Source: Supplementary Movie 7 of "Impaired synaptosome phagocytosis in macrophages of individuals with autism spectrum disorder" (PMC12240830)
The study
The authors take blood monocytes from adults with autism spectrum disorder (ASD) and typically developed (TD) adults, differentiate them for 6 days into macrophages with either GM-CSF or M-CSF, add synaptosomes purified from human iPSC-derived neurons, and measure phagocytosis by time-lapse microscopy.

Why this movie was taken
It is one of eight example movies of the assay, covering both macrophage types from one TD and one ASD donor. This one shows M-CSF macrophages of donor ASD21. It is a single phase-contrast panel (printed label "Filter : Ph"), 20x objective, so it shows cell shape and position only. The synaptosomes carry pHrodo Red, a dye that brightens in acidic compartments; that signal is recorded in a companion Texas Red movie and is not visible here. Filming began immediately after synaptosomes were added; one image every 9 min for 90 min (11 frames). No clock is printed. Scale bar 10 µm, bottom left.

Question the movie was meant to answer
How do M-CSF macrophages from an individual with ASD look and behave during 90 min with synaptosomes, as a phase-contrast reference for the fluorescence measurement of uptake?

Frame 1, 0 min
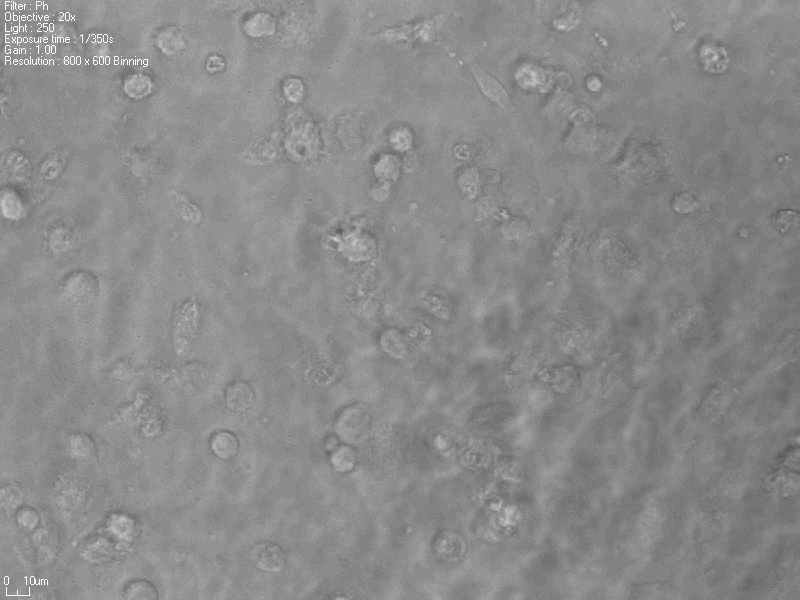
These are human macrophages, made by culturing an autistic donor's blood monocytes for six days in M-CSF, which signals through CSF1R to support survival and maturation. They have just been given synaptosomes, pinched-off nerve terminals about a micrometre or less across. In other work, macrophages and microglia recognise such material through complement receptors and phosphatidylserine-sensing receptors such as MerTK. Actin then pushes membrane around the particle, and the sealed phagosome is acidified by proton pumps and fuses with lysosomes. That acidification is what brightens pHrodo in the companion movie; here only cell form and movement can be followed.

At the start the population is mixed. Many cells are compact, rounded and bright in phase, about 10 µm across, so probably only weakly spread on the dish. Others lie flat, with granular, low-contrast bodies, as expected of firmly adherent macrophages, although a mottled haze, probably from the freshly added suspension, blurs their margins. A few are spindle-shaped, suggesting polarisation. Several touch in pairs or small clusters, and one cell near the centre has a ragged, ruffle-like edge with bright and dark material against it, which could be membrane folds, debris or aggregated synaptosomes. Some round cells may be dying or non-adherent. Single synaptosomes cannot be identified confidently, and internal granules cannot be taken as ingested cargo, so this frame is the baseline for shape and position.

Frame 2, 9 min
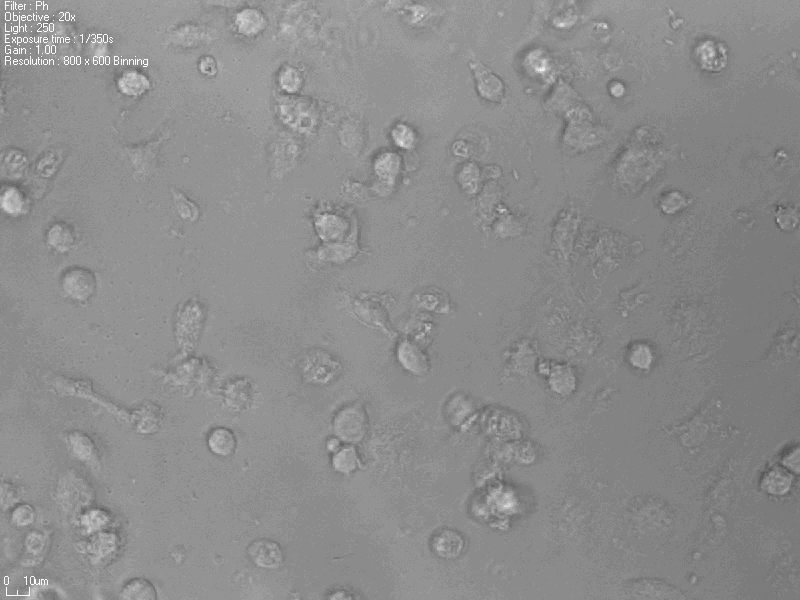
The adherent macrophages are remodelling their shape while many rounded cells stay almost in place, so motility is uneven across the population. Toward the lower left, a cell now stretches into a long, narrow process ending at a granular body. Near the centre, another has a tapered extension reaching an oval neighbour. The upper spindle-shaped cell has done the opposite, drawing in its thin ends to become a compact teardrop. Such changes within 9 min fit actin-driven protrusion and myosin-driven retraction, probably as ordinary surveying of the dish, with or without a response to synaptosomes.

The ragged central cell now shows a rounded body fringed with fine projections beside a flatter cell, favouring ruffles or filopodia over debris alone. No particle can be followed inward, so uptake is unproven. The background haze has cleared, so some of the indistinct margins noted earlier were optical, and the round cell newly distinct right of centre may have arrived or simply been obscured.

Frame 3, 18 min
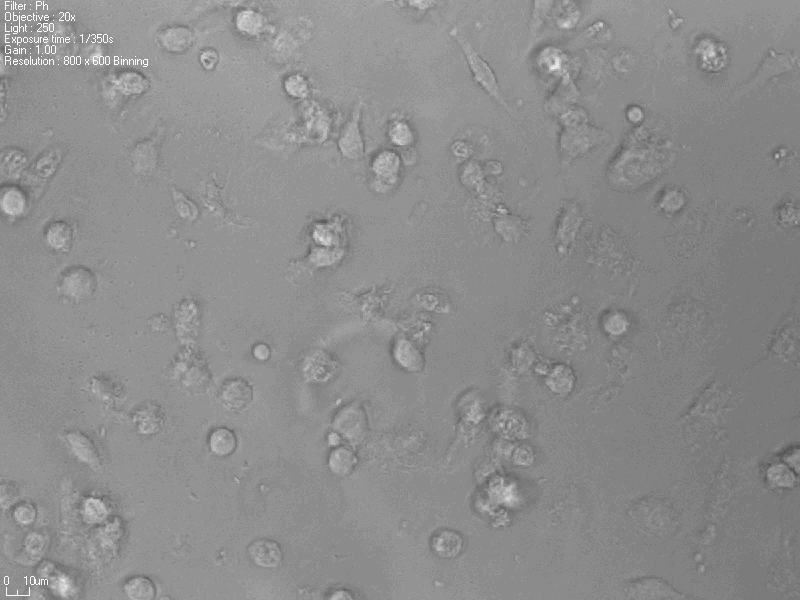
The adherent macrophages are cycling between extension and retraction, and several reverse what they did in the previous interval. The upper cell that had drawn in to a teardrop is again a long spindle with a thin process at each end, so that rounding was a transient phase. Just left of the upper-central round pair, a flat, faint cell has become a compact teardrop with a thin upward process. Conversely, the long lower-left process is gone: its cell is now compact and nearer the granular body, and the central tapered cell has lost its link to the oval neighbour and become ragged and branched.

Reversals this fast suggest alternating Rac-driven actin protrusion and Rho/myosin contraction, probably exploratory probing, though contact with synaptosomes could contribute. Most round cells hold position. A small round cell newly visible left of centre probably drifted in, as a weakly attached cell might. No engulfment can be resolved.

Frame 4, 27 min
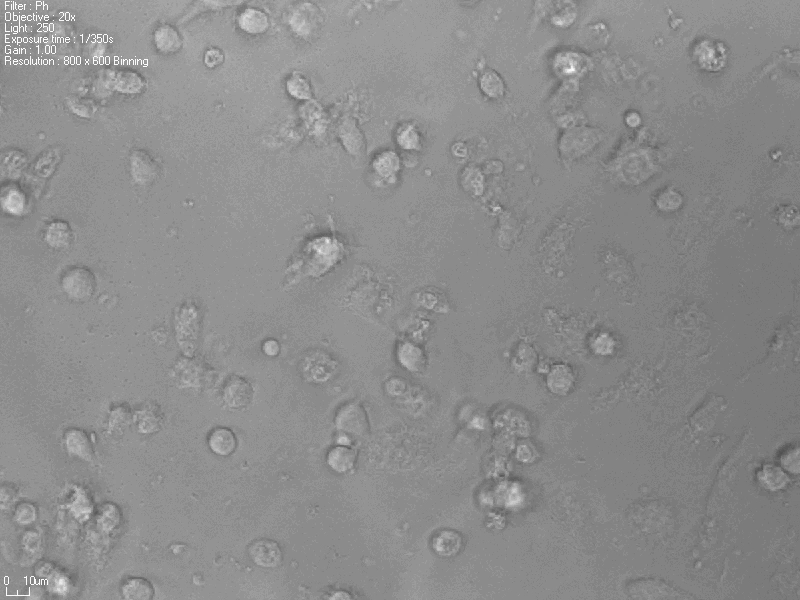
The macrophages keep alternating between spreading and contracting, and the two states now sit side by side. The upper spindle cell has again pulled in both processes and become a compact oval, its second such collapse, which suggests repeated bursts of myosin contraction and weakening of adhesions at its tips. The ragged, branched central cell has done the opposite, flattening into a broad, low-contrast sheet with fine edge projections, as Rac- and Arp2/3-driven lamellipodia would produce. A granular cell right of centre has likewise become wider and fainter.

The fringed cell near the centre has merged its two bright parts into one tilted body, with a thin upright spike and a flat skirt on its lower-left side; this could be polarisation, or two overlapping cells rearranging. Two thin cells left of it are no longer visible, having migrated, detached or spread too thin to see. The small round cell has shifted about 5 µm, supporting weak attachment. Uptake remains unresolved.

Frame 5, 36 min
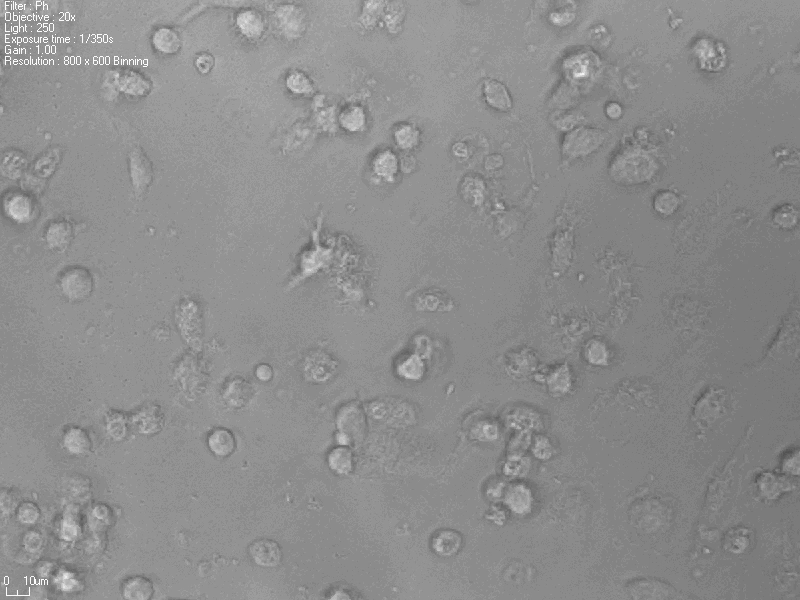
The macrophages continue to switch shape individually, but now two of them have also closed the gap between them. The broad ragged sheet near the centre has shifted roughly 10 µm up and left and now abuts the fringed cell. That cell has narrowed into an angular body with a thicker upright spike and a tapering tail, supporting the polarisation reading over mere overlap. Contact could reflect chance crawling, mutual attraction or shared material; one frame cannot separate these.

Just left of the upper-central pair, a flat elongated cell has rounded up and become phase-bright, probably through contraction and lost adhesion. The upper spindle cell remains a compact oval with only slightly pointed ends, but its body has crept about 5 µm along its long axis. A thin strand, not joined to the body, now shows ahead of it; it could be an old retraction fibre or a process whose base is too thin to see. Below centre, the ragged material above a bright cell has given way to a ring-like lobe on that cell. It could be a ruffle, a macropinosome or a neighbour, so it is not proof of engulfment.

Two small round cells moved about 10 µm in different directions, favouring crawling or loose attachment over stage drift.

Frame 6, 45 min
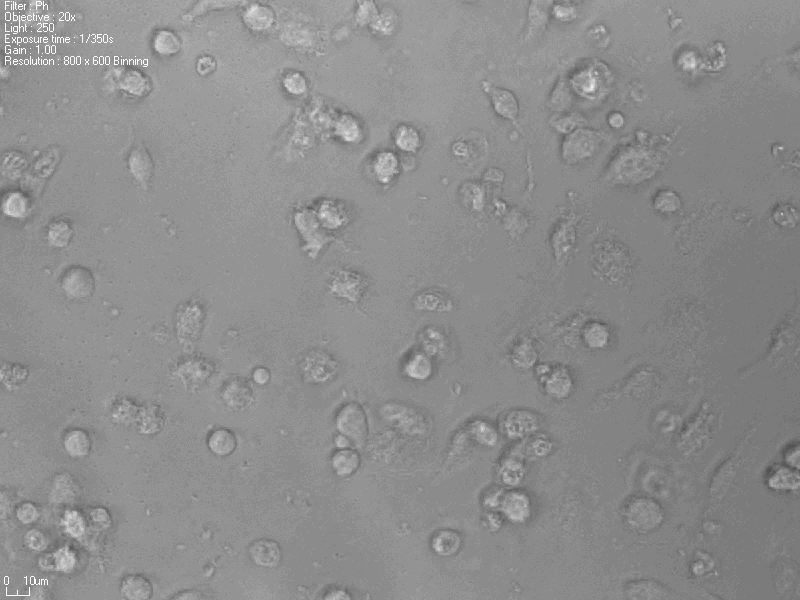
The contact between the two central macrophages was brief, and what sat there now resolves into three bodies. A rounded, ruffled cell and a flat, angular one lie about 15-20 µm further up, the way the spike had pointed, while a compact ragged cell stays behind with a thin strand that looks like a retraction fibre. This revives the overlapping-cells reading I had played down, although polarised crawling probably contributed, with the spike as a leading protrusion.

The upper spindle cell has extended both ends again, completing another cycle. To its right, a broad granular cell has stretched into a spindle with a frayed end, whereas flat, ragged material below it has gathered into a rounded granular cell, so spreading and contraction remain unsynchronised. The ring-like lobe below centre is now a rounder, granular body beside a smooth round cell, favouring a neighbour over a macropinosome.

Many round cells still barely move. Halfway through, motility persists, but uptake cannot be judged here.

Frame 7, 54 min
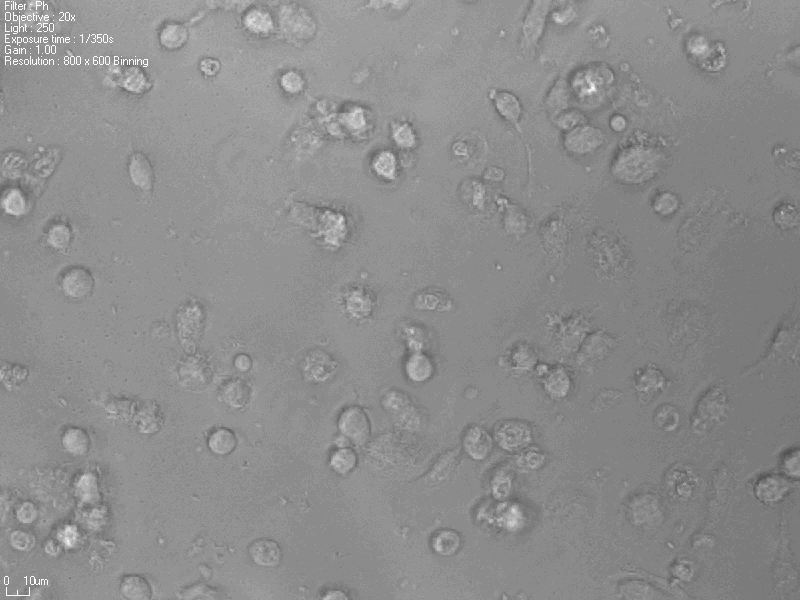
The macrophages still reshape one by one, with no shared shift toward spreading or rounding at 54 min. Right of centre, a phase-bright round cell has flattened into a faint sheet beside a ragged, broadening neighbour. To their right, where an elongated cell lay, there is now a compact, fringed body, as contraction and lost adhesion would produce. A faint flat patch remains at the other end of the old outline, so that outline may have held two cells. The frayed spindle further up has rounded into an oval, with the ruffled material on its upper side that it also bore at 36 and 45 min, while the granular cell below it has spread again.

The upper spindle cell now bears a process about 25 µm long on the side toward which its body has crept roughly 10 µm since 27 min, so this is probably a leading process. A separate strand lay there before, so the cell may have rejoined an old fibre rather than grown all of it.

In the central group, the ragged cell has moved 5-10 µm away, lost its strand and gained radial projections. Below centre, a cell's apparent tail separates as a slender second cell, another case of overlap mimicking polarity. The lowest cluster has packed into one bright mass, which could be contact, overlap or damage; engulfment is not resolved.

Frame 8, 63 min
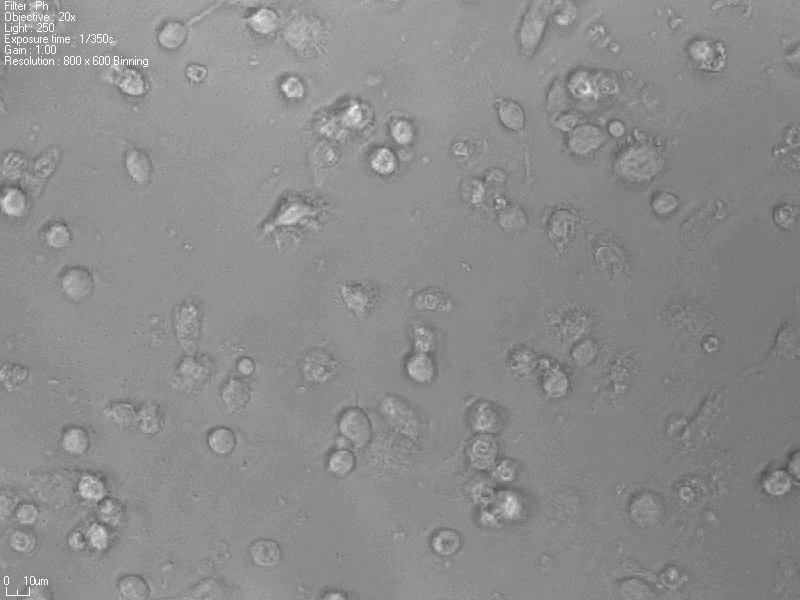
The macrophages continue to reshape out of step, and several changes seen at 54 min have already reversed. Right of centre, the faint sheet has rounded up again, while the compact fringed cell beside it appears to have moved toward it and spread into a thin, ragged layer. Adhesion and contraction therefore remain reversible in these cells.

Left of centre, the clumped, ruffled body and its flat neighbour now form one angular outline with a bright ridge and a fringed skirt. This probably reflects renewed actin-driven spreading, although the two cells could simply overlap. The radially fringed cell below has become wedge-shaped, with fine fibres on one side, suggesting polarisation.

Below centre, two rounded cells have shifted roughly 10-15 µm into a column, so rounding does not always mean immobility. Separate granular bodies now show beside the bright mass, favouring contact or overlap over damage. The upper spindle cell keeps its long process this time. Uptake remains unresolved.

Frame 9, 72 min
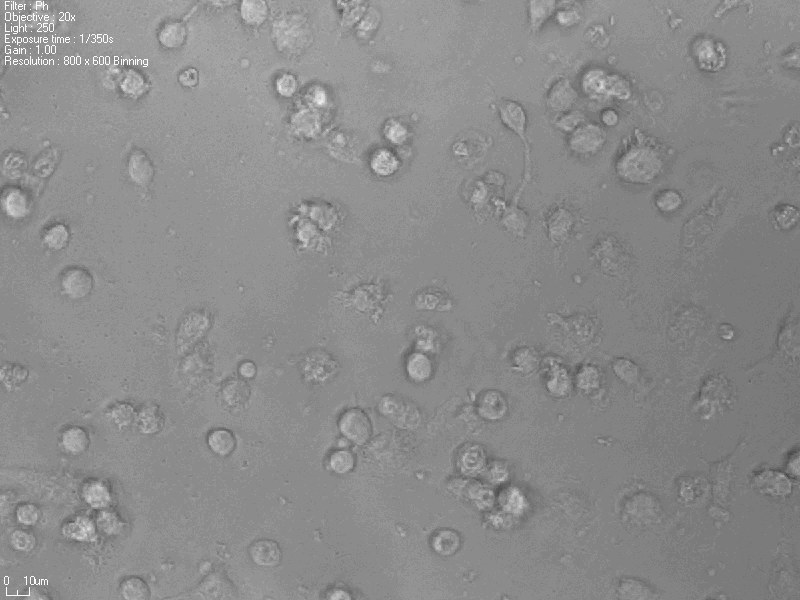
The macrophages are still remodelling independently, and the upper spindle cell now reaches a neighbour instead of retracting as it did in earlier cycles. Its process has thickened, curved and lengthened by roughly 10 µm, ending at the flat granular cell below. The thickening suggests that cytoplasm and cytoskeleton have moved into it, probably stabilised by adhesion. Contact is apparent, but fusion or exchange of material cannot be seen.

Left of centre, the angular, fringed outline has broken up into clumped, ruffled lobes. This favours overlapping cells over the single spreading outline I favoured at 63 min. The wedge-shaped cell below has spread its fringe to several sides, so its polarity was short-lived. The ragged upper group has shifted about 10-15 µm toward a round cell, while its flat companion stretches out the other way.

Below centre, the column of rounded cells has opened, showing that such contacts are loose. Many round cells remain static, and uptake is unresolved.

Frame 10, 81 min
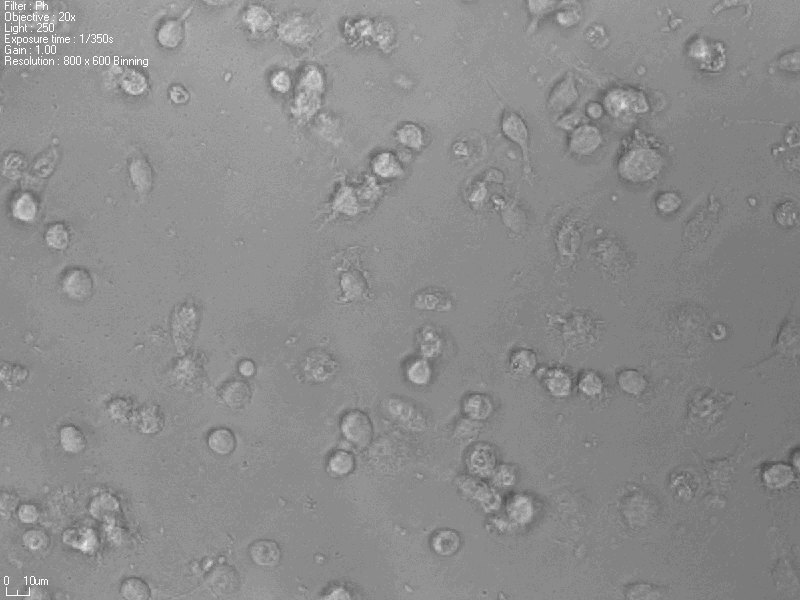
The macrophages are still making and breaking contacts, and the upper spindle cell has withdrawn most of the process that reached its neighbour at 72 min. The thick part has shortened by roughly 15 µm, but a faint, broken line crosses the rest of the gap, so a thin tether or deposited fibre may remain. Meanwhile the body has advanced about 5 µm toward that neighbour, and a fine thread is now clear at the opposite pole, like a retraction fibre behind a crawling cell. Contraction along an anchored process could pull the body forward in this way. The two cells stay distinct, which argues against fusion.

Left of centre, the clumped, lobed cells have moved about 20 µm up and right, so that ragged membrane now abuts the nearer of two bright round cells. Fibres splay from the far side, as retraction fibres would behind a crawling cell; attraction or chance could have brought them together. The multi-fringed cell below has gathered into a compact body with a ruffled skirt mainly on its upper side, suggesting renewed polarity.

At upper right, a bright, lobed cell has moved about 10 µm and now lies beside a small round cell that has itself shifted about 7 µm toward a cluster. At lower left, the uppermost rounded cell of a cluster has flattened and gained a ragged edge, while many isolated round cells stay put. Uptake remains unresolved.

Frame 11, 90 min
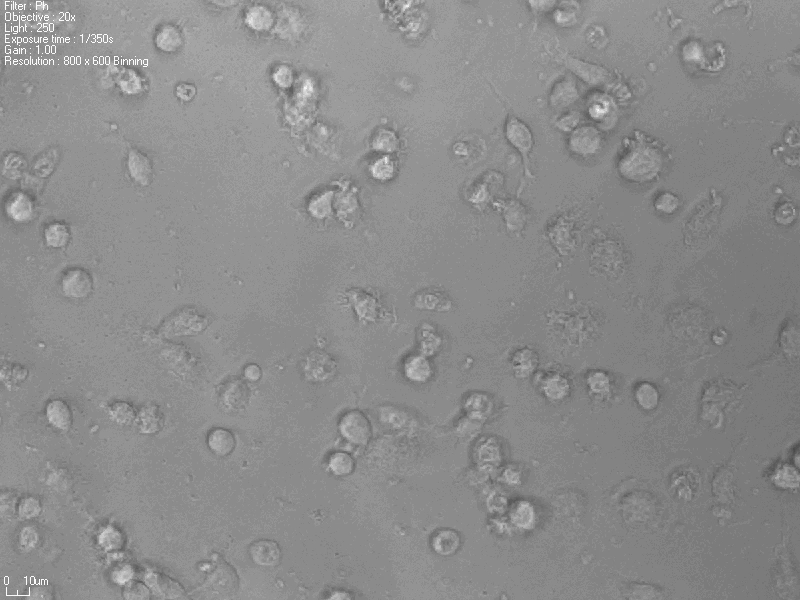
The macrophages end the recording still crawling and probing independently. Left of centre, the ruffled group has pulled back from the bright round cell it had reached and lost its splayed fibres, leaving a smoother body beside a ruffled one. One of the round cells has meanwhile moved about 10 µm to stack above its partner. The multi-fringed cell below has shifted about 10 µm away from its ruffled skirt and now bears fringes at opposite ends, so that skirt was probably not a lasting leading edge, as I had suggested at 81 min.

The upper spindle cell again has a distinct thin extension almost to its flat neighbour, along the line of the faint strand seen at 81 min, suggesting that it re-used that contact path. Its body now lies about 24 µm from its position at 9 min, toward that neighbour, so the cycling accompanied slow net crawling. At upper right, the bright, lobed cell has probably moved back over the place where the small round cell lay, and the small cell is no longer visible; it may be covered or engulfed. An elongated cell with a ruffled end has appeared just above. The lower-left cluster has lost its broad ragged margins and drawn out into a row.

Across 90 min, many round cells stayed put while others kept remodelling, with no shared shape response. Synaptosome uptake needs the pHrodo record.

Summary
M-CSF macrophages survey their surroundings by pushing out actin-driven membrane and pulling it back by contraction. In other work, contact with synaptic material triggers receptor-guided engulfment, then phagosome acidification. Here only shape and movement are visible.

At 0 min the population mixed rounded, phase-bright cells with flat, granular ones and a few spindles. Many isolated round cells barely moved, several of them by less than 2 µm in 90 min. Others changed shape between successive frames: the upper spindle cell was compact at 9 and 27 min, extended at 18 and 45 min, reached a flat neighbour at 72 min, had largely withdrawn by 81 min and extended again at 90 min. Its body meanwhile crept about 24 µm toward that neighbour. The ruffled group left of centre rearranged at 45, 63 and 72 min, touched a round cell at 81 min and withdrew by 90 min. Right of centre, a round cell flattened at 54 min and rounded up again at 63 min. Adhesion and contraction therefore looked reversible and unsynchronised, with no population-wide shift toward spreading or rounding.

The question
The movie answers the question partly. It serves well as a shape reference: the donor's macrophages are varied, many are nearly static, and a motile subset ruffles, crawls and makes brief contacts (compare 0, 27, 45, 72 and 90 min). No widespread collapse or detachment is apparent, although phase contrast cannot establish viability.

It does not show uptake. Single synaptosomes are not identifiable, internal granules cannot be called cargo, and overlapping cells often mimicked polarity or engulfment. The companion Texas Red movie of this same field brightens from 9-18 min onward, very unequally between cells. One round cell at upper left that moved less than 2 µm is among the brightest, whereas other static round cells stay almost dark, so stillness or rounding in phase does not predict uptake. A TD M-CSF field also mixes shapes and brightens, but with one field per donor and no synaptosome-free control, nothing here can be attributed to ASD, M-CSF or synaptosomes. Early haze, present in the TD movie too, makes the first frame a weak baseline for flat cells.

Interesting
1. At upper right, a bright, lobed cell moved next to a small round cell at 81 min and probably lay over its site at 90 min, when the small cell was no longer visible. This could be uptake of a dying cell, which might compete with synaptosomes. Confidence is low, because simple covering fits too, and the site stays dark in the pHrodo movie, which would not label unstained prey. Membrane dyes, annexin V and confocal z-stacks would test it.

2. The upper spindle cell extended and retracted repeatedly while its body advanced toward the neighbour it touched, perhaps along an old fibre used as a track. Confidence is high for the cycling and net crawl, and low for their cause. Imaging every 10–30 s with LifeAct, with and without synaptosomes or a ROCK inhibitor, would help.

3. A large upper-right cell kept ruffles on its upper side from at least 36 to 90 min, unlike its neighbours' short-lived edges, and in the companion movie its pHrodo signal rises steadily, first as a crescent on the ruffled side. The ruffles could mark macropinocytosis, which M-CSF promotes in other work (PMC4310286), or phagocytic capture. Confidence is high for persistence and low for function. Fluorescent dextran with or without EIPA, alongside pHrodo, would test whether fluid uptake contributes to the signal.

